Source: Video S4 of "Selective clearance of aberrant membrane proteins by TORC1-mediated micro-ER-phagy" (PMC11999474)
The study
The authors ask how budding yeast deal with misfolded or excess membrane proteins of the endoplasmic reticulum (ER) during normal growth and under nutritional, ER or heat stress.

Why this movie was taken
It is part of the live imaging of cells about 30 min after rapamycin (200 nM), which mimics nutritional stress. If it is S4, the cells are doa10Δ atg1Δ: they lack an ER ubiquitin ligase, so the test protein builds up, and they lack macro-autophagy. Green: Deg1-Vma12-GFP, a model misfolded ER membrane protein. Magenta: FM4-64, marking the membrane of the vacuole (yeast lysosome). Confocal 3D reconstruction, shown with and without green, at three time points 5 s apart (0, 5, 10 s); each occupies many movie frames. Scale bar 2 µm.

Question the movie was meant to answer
How do the vacuolar membrane and the green protein change in shape and position relative to each other over 10 s?

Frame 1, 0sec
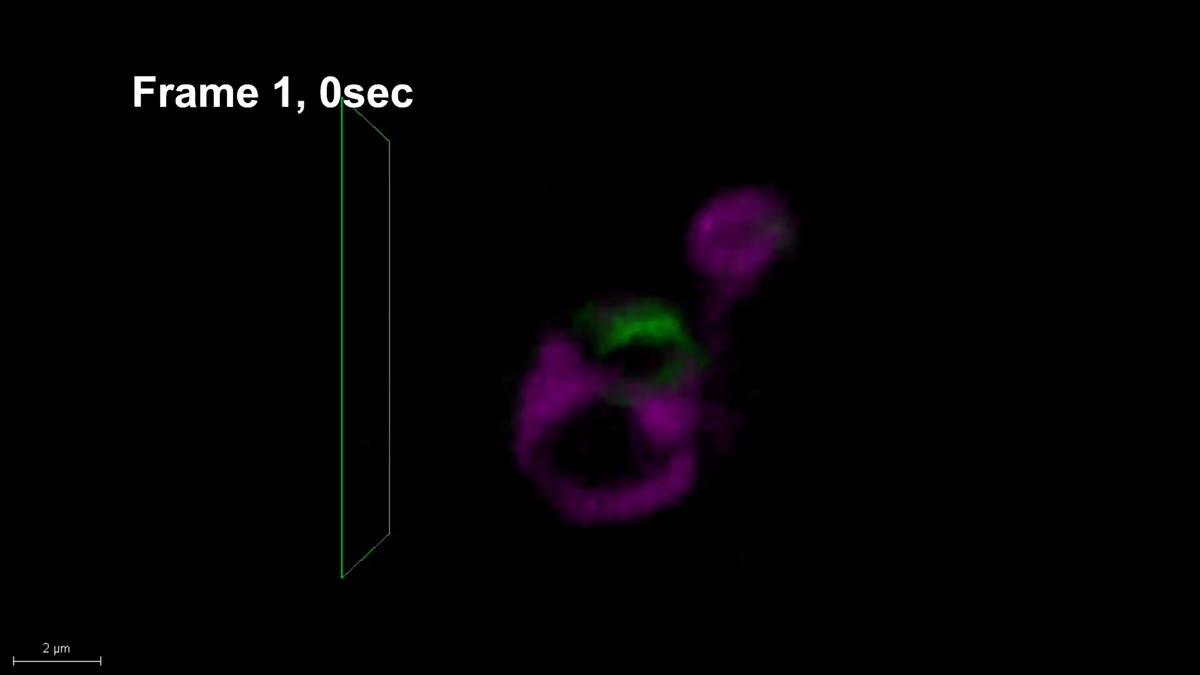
The two membrane systems here are the vacuole, yeast's degradative organelle, outlined by FM4-64, and the ER, carrying the misfolded membrane protein Deg1-Vma12-GFP. Normally, Doa10 ubiquitinates such proteins so that proteasomes can destroy them. Without Doa10 (if this is the doa10Δ atg1Δ strain), the protein accumulates, and without Atg1 macro-autophagosomes cannot carry ER to the vacuole. A remaining route is micro-ER-phagy, known from other work, in which the vacuolar membrane itself folds around ER and pinches it into the lumen. Rapamycin inhibits TORC1, imitating starvation and favouring such degradation. The movie asks whether vacuole and ER remodel together within seconds.

At this moment the ER and vacuole are closely apposed. The GFP protein forms an uneven ring about 2 µm across, probably nuclear-envelope ER, strongest on the side away from the vacuole and weak where the two organelles meet. The large vacuole looks indented there, with thick FM4-64-labelled shoulders flanking the ring. This could be early engulfment, or simply a nucleus resting against a soft vacuole at a nucleus-vacuole junction. No GFP is clearly inside the vacuolar lumen. A smaller vacuole with a faint tail toward the large one probably lies in a bud, although cell outlines are not visible.

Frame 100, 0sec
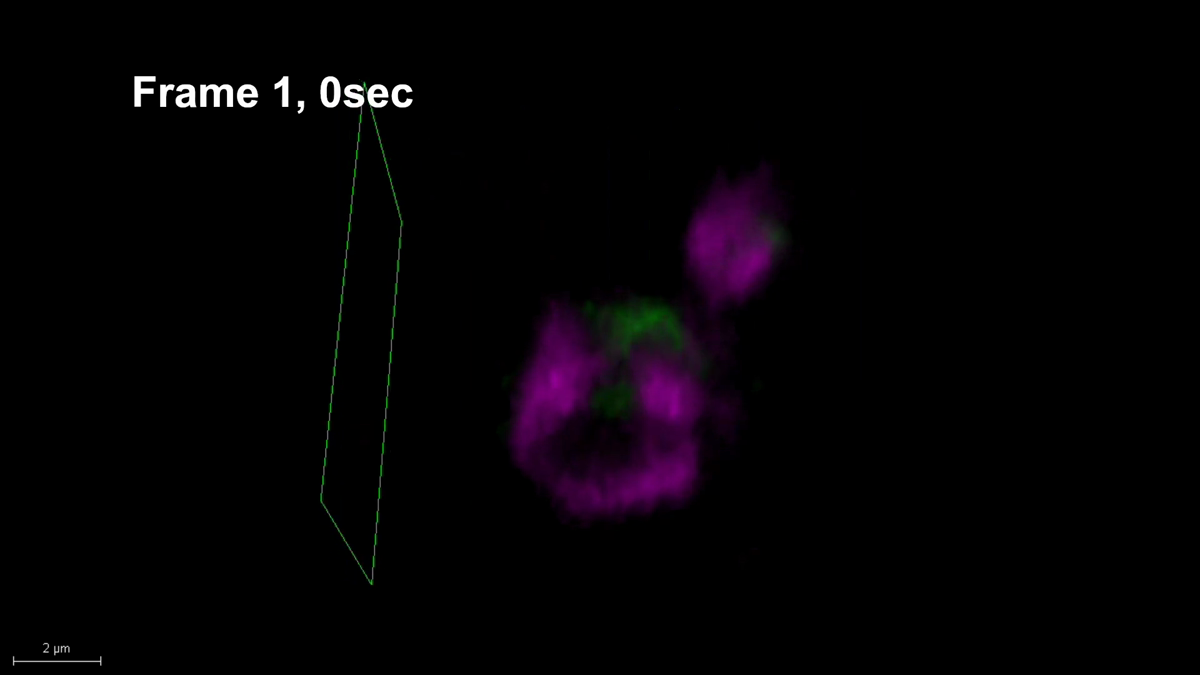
No time has passed in the cell: the clock still reads 0 s, so the apparent changes come from digitally hiding and restoring the ER signal and then tilting the same volume. With Deg1-Vma12-GFP hidden at the first, sharper angle, FM4-64 joins the two shoulders in a continuous band, at its weakest about half as bright as they are, between the ER's hollow and the dark lumen. Vacuolar membrane therefore probably lines the dent, as at a nucleus-vacuole contact or an open pocket.

FM4-64 also forms a faint patch over one side of the outer ER. It is almost absent where GFP is brightest, so signal bleed-through does not explain it. It could be vacuolar membrane reaching partly around the ER, as if starting to engulf it, a separate lobe or an endosome.

The tilt then shows that Deg1-Vma12-GFP, though weak, is present in the indentation as well as on the far side: a separate-looking patch lies between the shoulders, at the edge of the lumen. It could be ER seated in a vacuolar pocket or nuclear envelope pressed into a dent. Axial blur in this view prevents us from telling whether the pocket is closed.

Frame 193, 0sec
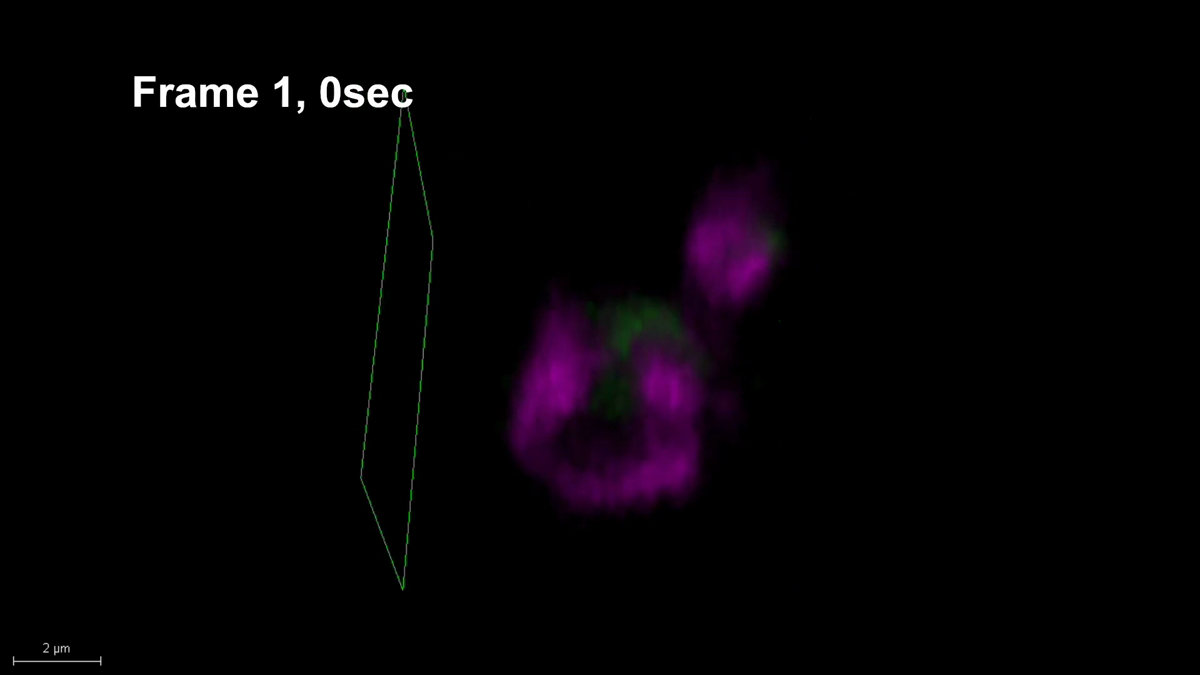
The clock still reads 0 s, so neither organelle has moved, and the shifts in shape come from viewing the same volume at a slightly different tilt. From this angle, the Deg1-Vma12-GFP cap seems to extend down between the vacuolar shoulders toward the inner patch. That weakens my earlier description of a separate patch: the ER in the indentation may still be continuous with the nuclear-envelope-like ER outside, as a pinched-off fragment would not be, although overlap in depth could produce the same link.

With GFP hidden, axial smear at this angle loses the FM4-64 band that joined the shoulders in the sharper view; only a haze that fades toward the lumen spans the gap beneath the cap. Absence of a line here is therefore not evidence that the membrane is missing, but it leaves the band's continuity in depth untested. An open pocket holding ER, or a nucleus pressed into a dent, remains possible. One static volume cannot show active engulfment; the 5 s and 10 s volumes must test that.

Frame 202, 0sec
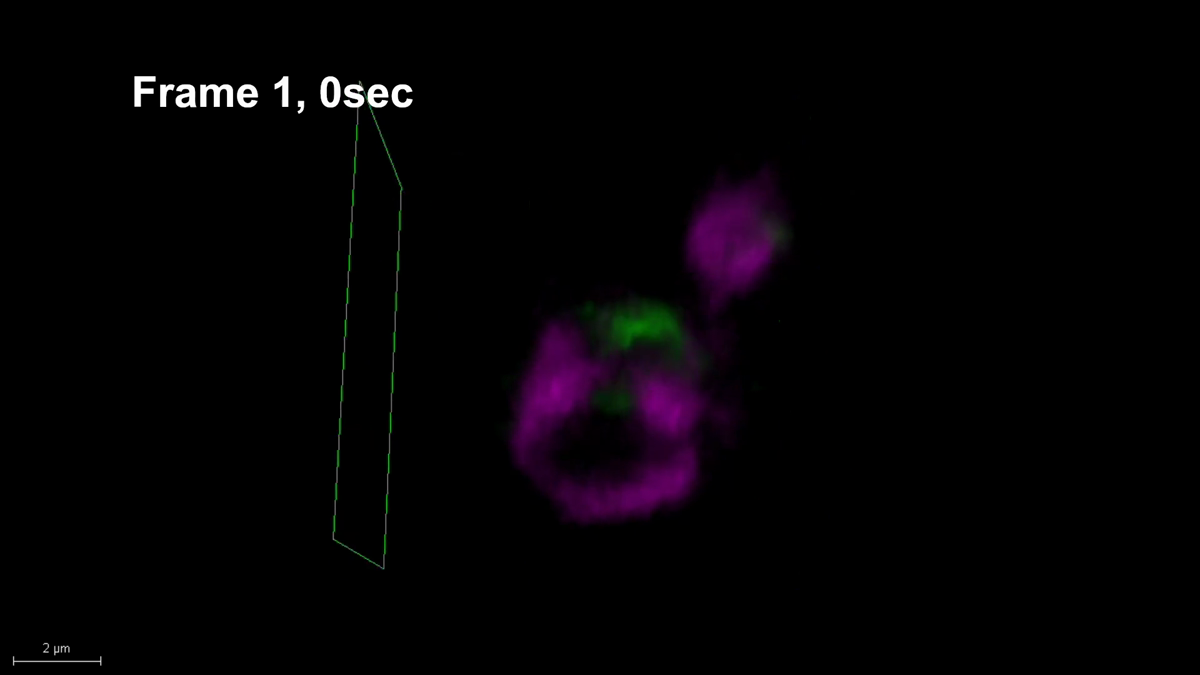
Neither organelle has moved, because the clock still reads 0 s and only the viewing angle has changed, so the stronger Deg1-Vma12-GFP cap is not protein accumulating. This angle, with less axial smearing, separates the cap from the GFP patch at the edge of the vacuolar lumen. The apparent link I described between them was therefore probably at least partly overlap in depth, and continuity of the inner ER with the outer ER is again unproven.

The cap and patch lie a little under 2 µm apart, about the width of a yeast nucleus, so they could be opposite sides of one nuclear envelope pressed into the vacuole. However, the FM4-64-labelled shoulders lean inward between them, with faint signal near the gap, as the rim of a vacuolar pocket narrowing around ER would. No closed membrane surrounds the inner patch, so neither reading is settled, nor is pinching-off shown.

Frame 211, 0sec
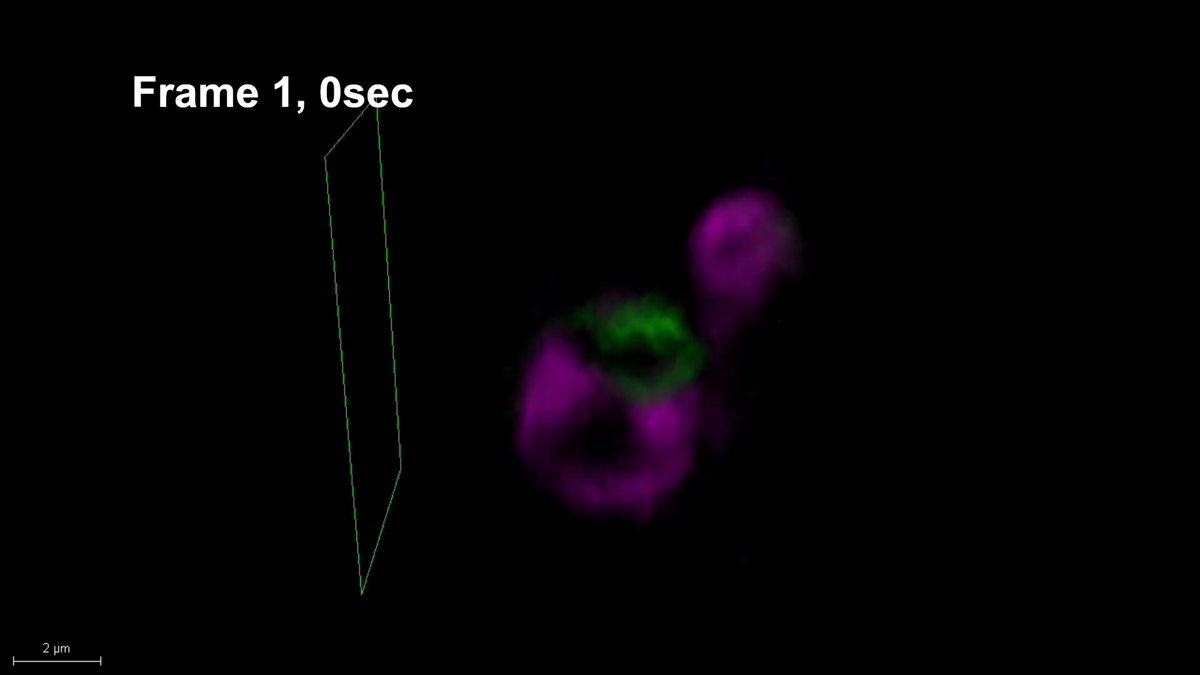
The clock still reads 0 s, so neither organelle has moved. A different cut or tilt through the same volume now shows the ER and vacuole more clearly as neighbours. Deg1-Vma12-GFP forms a nearly closed ring a little over 2 µm across around an unlabelled interior, as expected for nuclear-envelope ER. As the view shifts, the inner GFP patch joins the ring's vacuole-facing arc, so my earlier "separate" patch was probably part of this one envelope rather than a detached fragment.

That arc presses against the vacuole's dent, between FM4-64-rich shoulders, in the arrangement expected of a nucleus-vacuole junction. Uptake of a small ER piece elsewhere on this contact remains possible, but no pinching-off is seen.

The smaller vacuole now shows a hollow centre and a broader tail toward the large one. If it lies in a bud, the tail is probably a vacuole-inheritance strand, although a continuous connection is not resolved.

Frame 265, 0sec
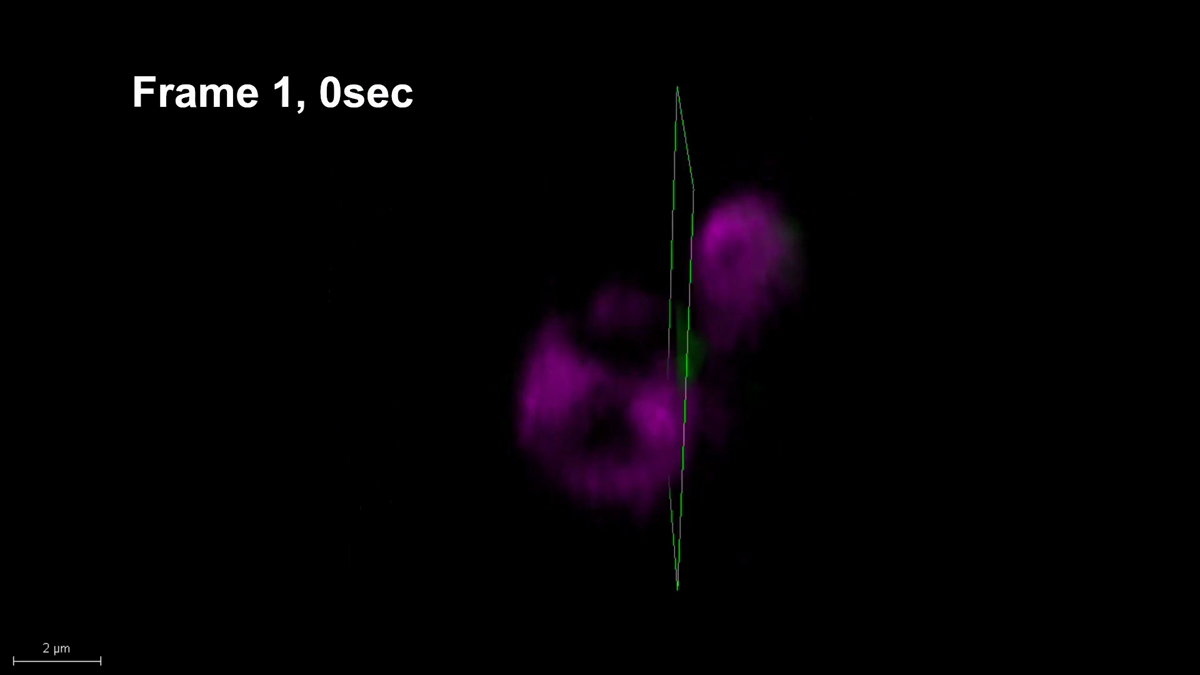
The clock still reads 0 s, so neither organelle has moved. Deg1-Vma12-GFP has not been lost or degraded: its signal is being cut away digitally, leaving a sliver of the ER ring, while FM4-64 stays.

With most of the ER hidden, the vacuole shows a concave face where the ring sat. A fainter FM4-64 band again bridges the two shoulders, separating this hollow from the dark lumen. Because the band now appears from two angles, it is probably vacuolar membrane rather than blur. The ring's inner arc lies on this band or slightly outside it, so the ER probably rests against the outer face of the vacuole, although the two are nearly too close to separate.

Beyond the hollow, an FM4-64 patch about 1.5 µm wide overlaps the ER's outer side. It avoids the brightest GFP, so it is not bleed-through. It could be a vacuolar lip curling around the ER, but its gaps to the shoulders leave a separate vacuolar lobe or endosome possible. The ER is cradled, perhaps partly surrounded; enclosure is not shown.

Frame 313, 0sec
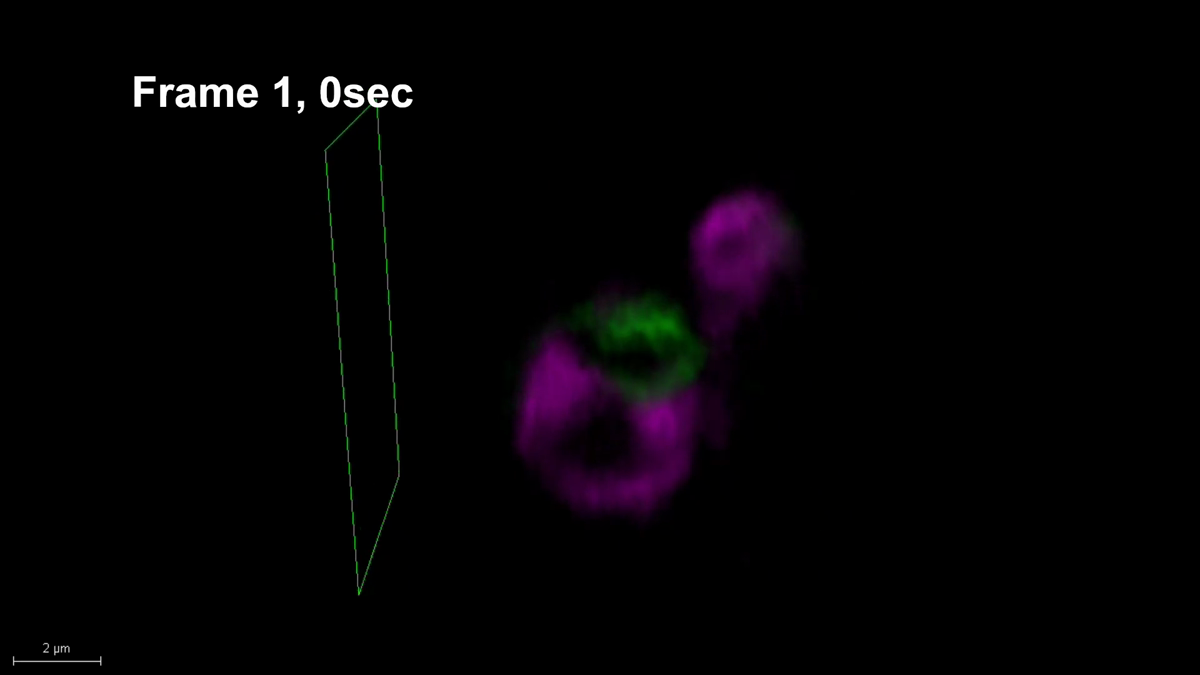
The ER and vacuole are still in their 0 s state. Deg1-Vma12-GFP was only digitally hidden and restored, and the volume then tilted, so its return is not new synthesis or movement. Restored, the ER ring fills the vacuole's concave face, its inner arc lying against the FM4-64 between the shoulders. This supports a nucleus-sized envelope cradled by the vacuole, with no distinct GFP body free in the lumen.

The FM4-64 patch on the ER's outer side remains when GFP is fully hidden. It sits to one side of the strongest GFP, where FM4-64 is almost absent, so it labels a real membrane and is not bleed-through. A vacuolar lip partly embracing the ER is plausible, as is a separate lobe or endosome.

Faint GFP beside the smaller vacuole disappears and returns with the channel, so it may be bud ER. That vacuole's tail now looks thinner, so its earlier breadth was partly axial blur.

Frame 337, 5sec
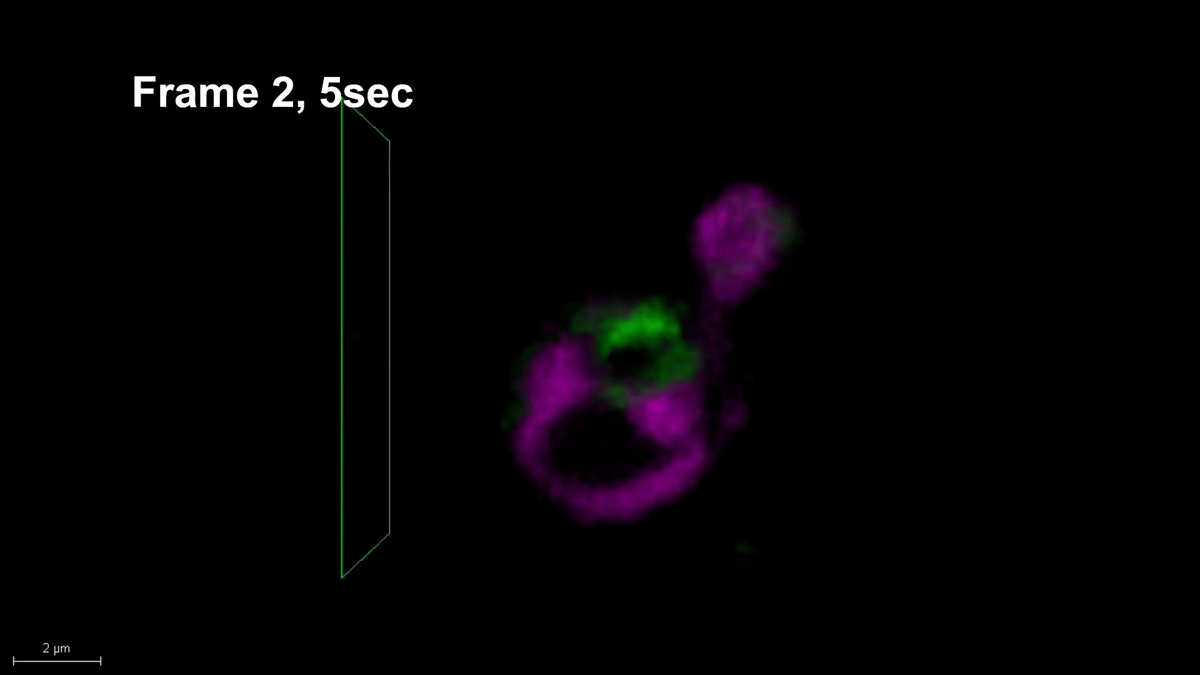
Five seconds on, the ER and vacuole keep their close embrace, with only modest local differences. The viewing angle matches the first 0 s view, and the Deg1-Vma12-GFP ring, still about 2.5 µm across, sits between the two FM4-64-rich shoulders, as expected of a nuclear envelope held at a stable contact. Its bud-facing wall looks thicker, narrowing the interior, and its vacuole-facing arc is patchier: a small GFP spot lies in the gap between the shoulders, at the edge of the lumen. ER could be starting to bulge into the vacuole there, but the spot still adjoins the ring, and no FM4-64 surrounds it. GFP covers FM4-64 behind it in this rendering, so the membrane under the spot cannot be judged here.

GFP is brighter almost everywhere, including beside the smaller vacuole and along the large vacuole's flank, where probable peripheral ER was already faintly visible. Such a general rise is more likely a difference in sampling or display than new protein.

The lumen is slightly longer and flatter, by roughly 0.2 µm, and a compact FM4-64 spot stands where there was haze beside the large vacuole. A flexible membrane and a moving endosome could do this, but so could a slightly different optical section. Pinching-off is not shown.

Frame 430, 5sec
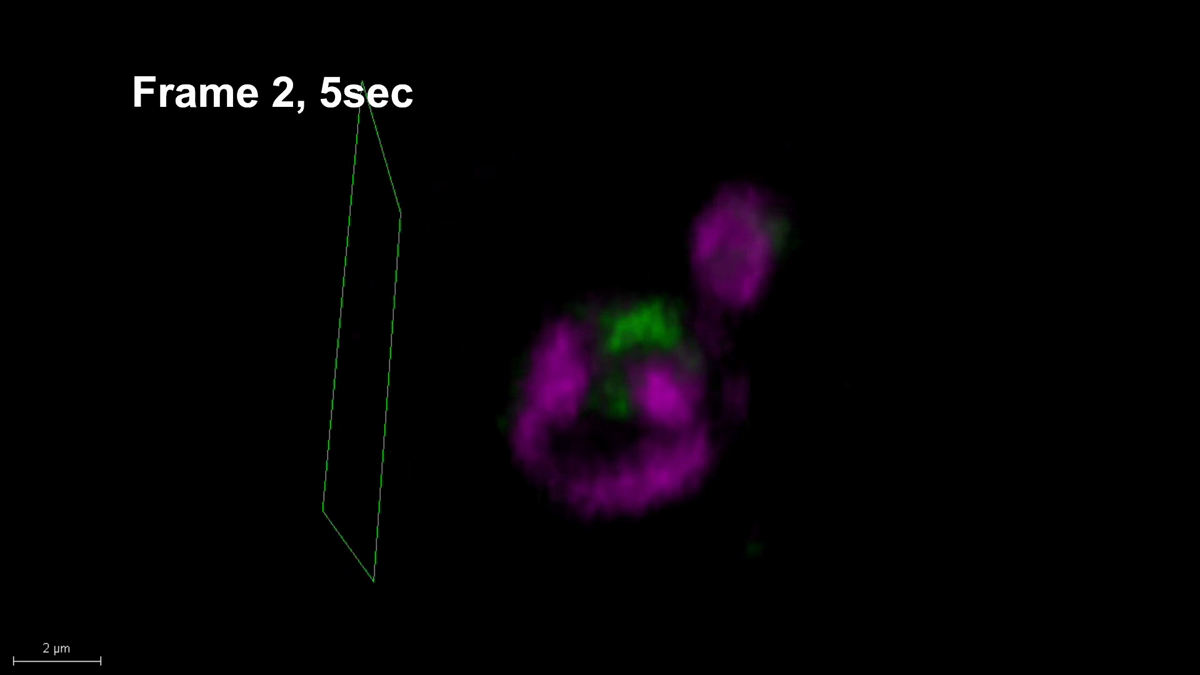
The ER and vacuole are still in their 5 s state: Deg1-Vma12-GFP was hidden and restored digitally, and the volume was then tilted, so neither the vanishing nor the reshaping is biological. With GFP hidden, a faint FM4-64 band still joins the two shoulders between the ER's hollow and the dark lumen, as bright at its weakest point as at 0 s. The membrane lining the contact has therefore not visibly opened beneath the small GFP spot, and probably still separates most of the ER from the lumen.

On the hollow's outer side, a dim FM4-64 arc now seems to run from one shoulder partway over the GFP cap, leaving the other side open. It is missing where the cap is brightest, so it is not bleed-through. This fits a vacuolar lip or lobe partly embracing the nuclear-envelope-like ER, although an adjacent endosome remains possible.

After the tilt, the inner GFP appears deeper between the shoulders and separate from the cap, much as it did at 0 s. Viewing angle can explain this, so inward movement or pinching-off is not shown.

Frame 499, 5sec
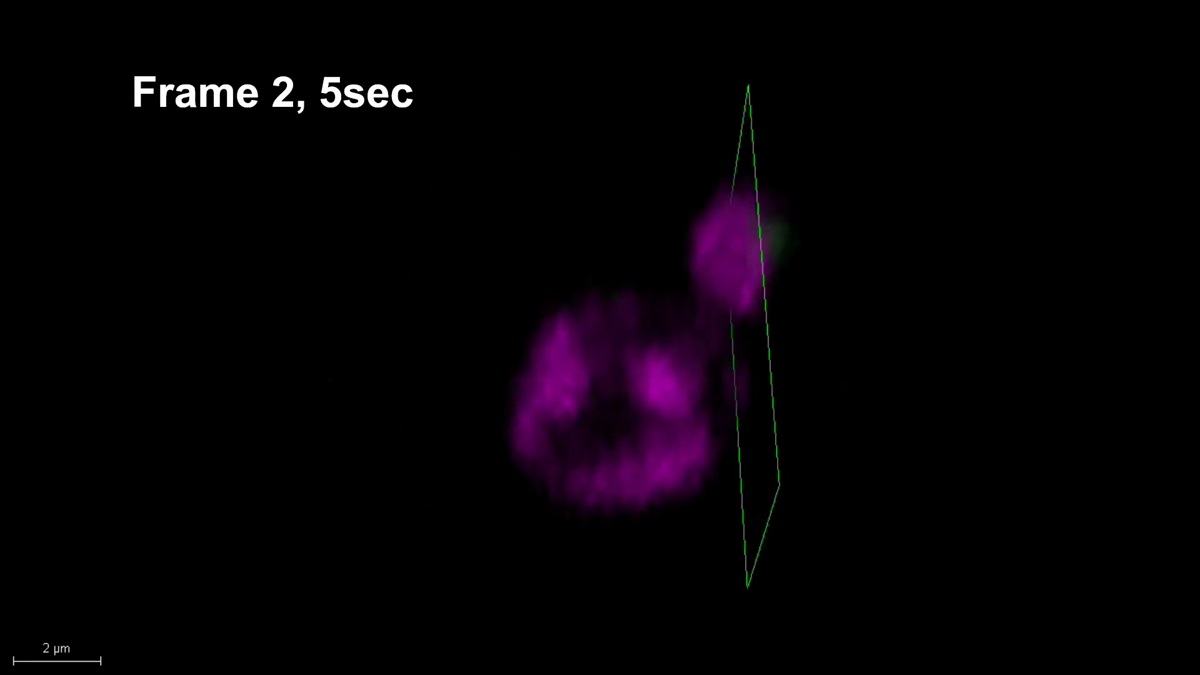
The ER and vacuole are still in their 5 s state. The loss of Deg1-Vma12-GFP is a digital cut, not degradation, and it spares the faint GFP beside the smaller vacuole only because the cut has not yet passed it.

Just before the cut, a slight tilt joined the inner GFP to the strong cap through a dim column about 1 µm wide between the two FM4-64-rich shoulders. The separation in my last note was therefore probably angle-dependent: the inner ER may still be continuous with the nuclear-envelope-like ER rather than pinched off, although overlap in depth could also join them.

With GFP hidden, faint FM4-64 extends from one shoulder over the place where the cap sat and fades toward the other. This again fits a vacuolar lip partly covering the ER, or a neighbouring endosome. Between the shoulders only haze remains at this angle, so the bridging membrane I described is less certain here. The ER looks held in a vacuolar pocket; closure is not shown.

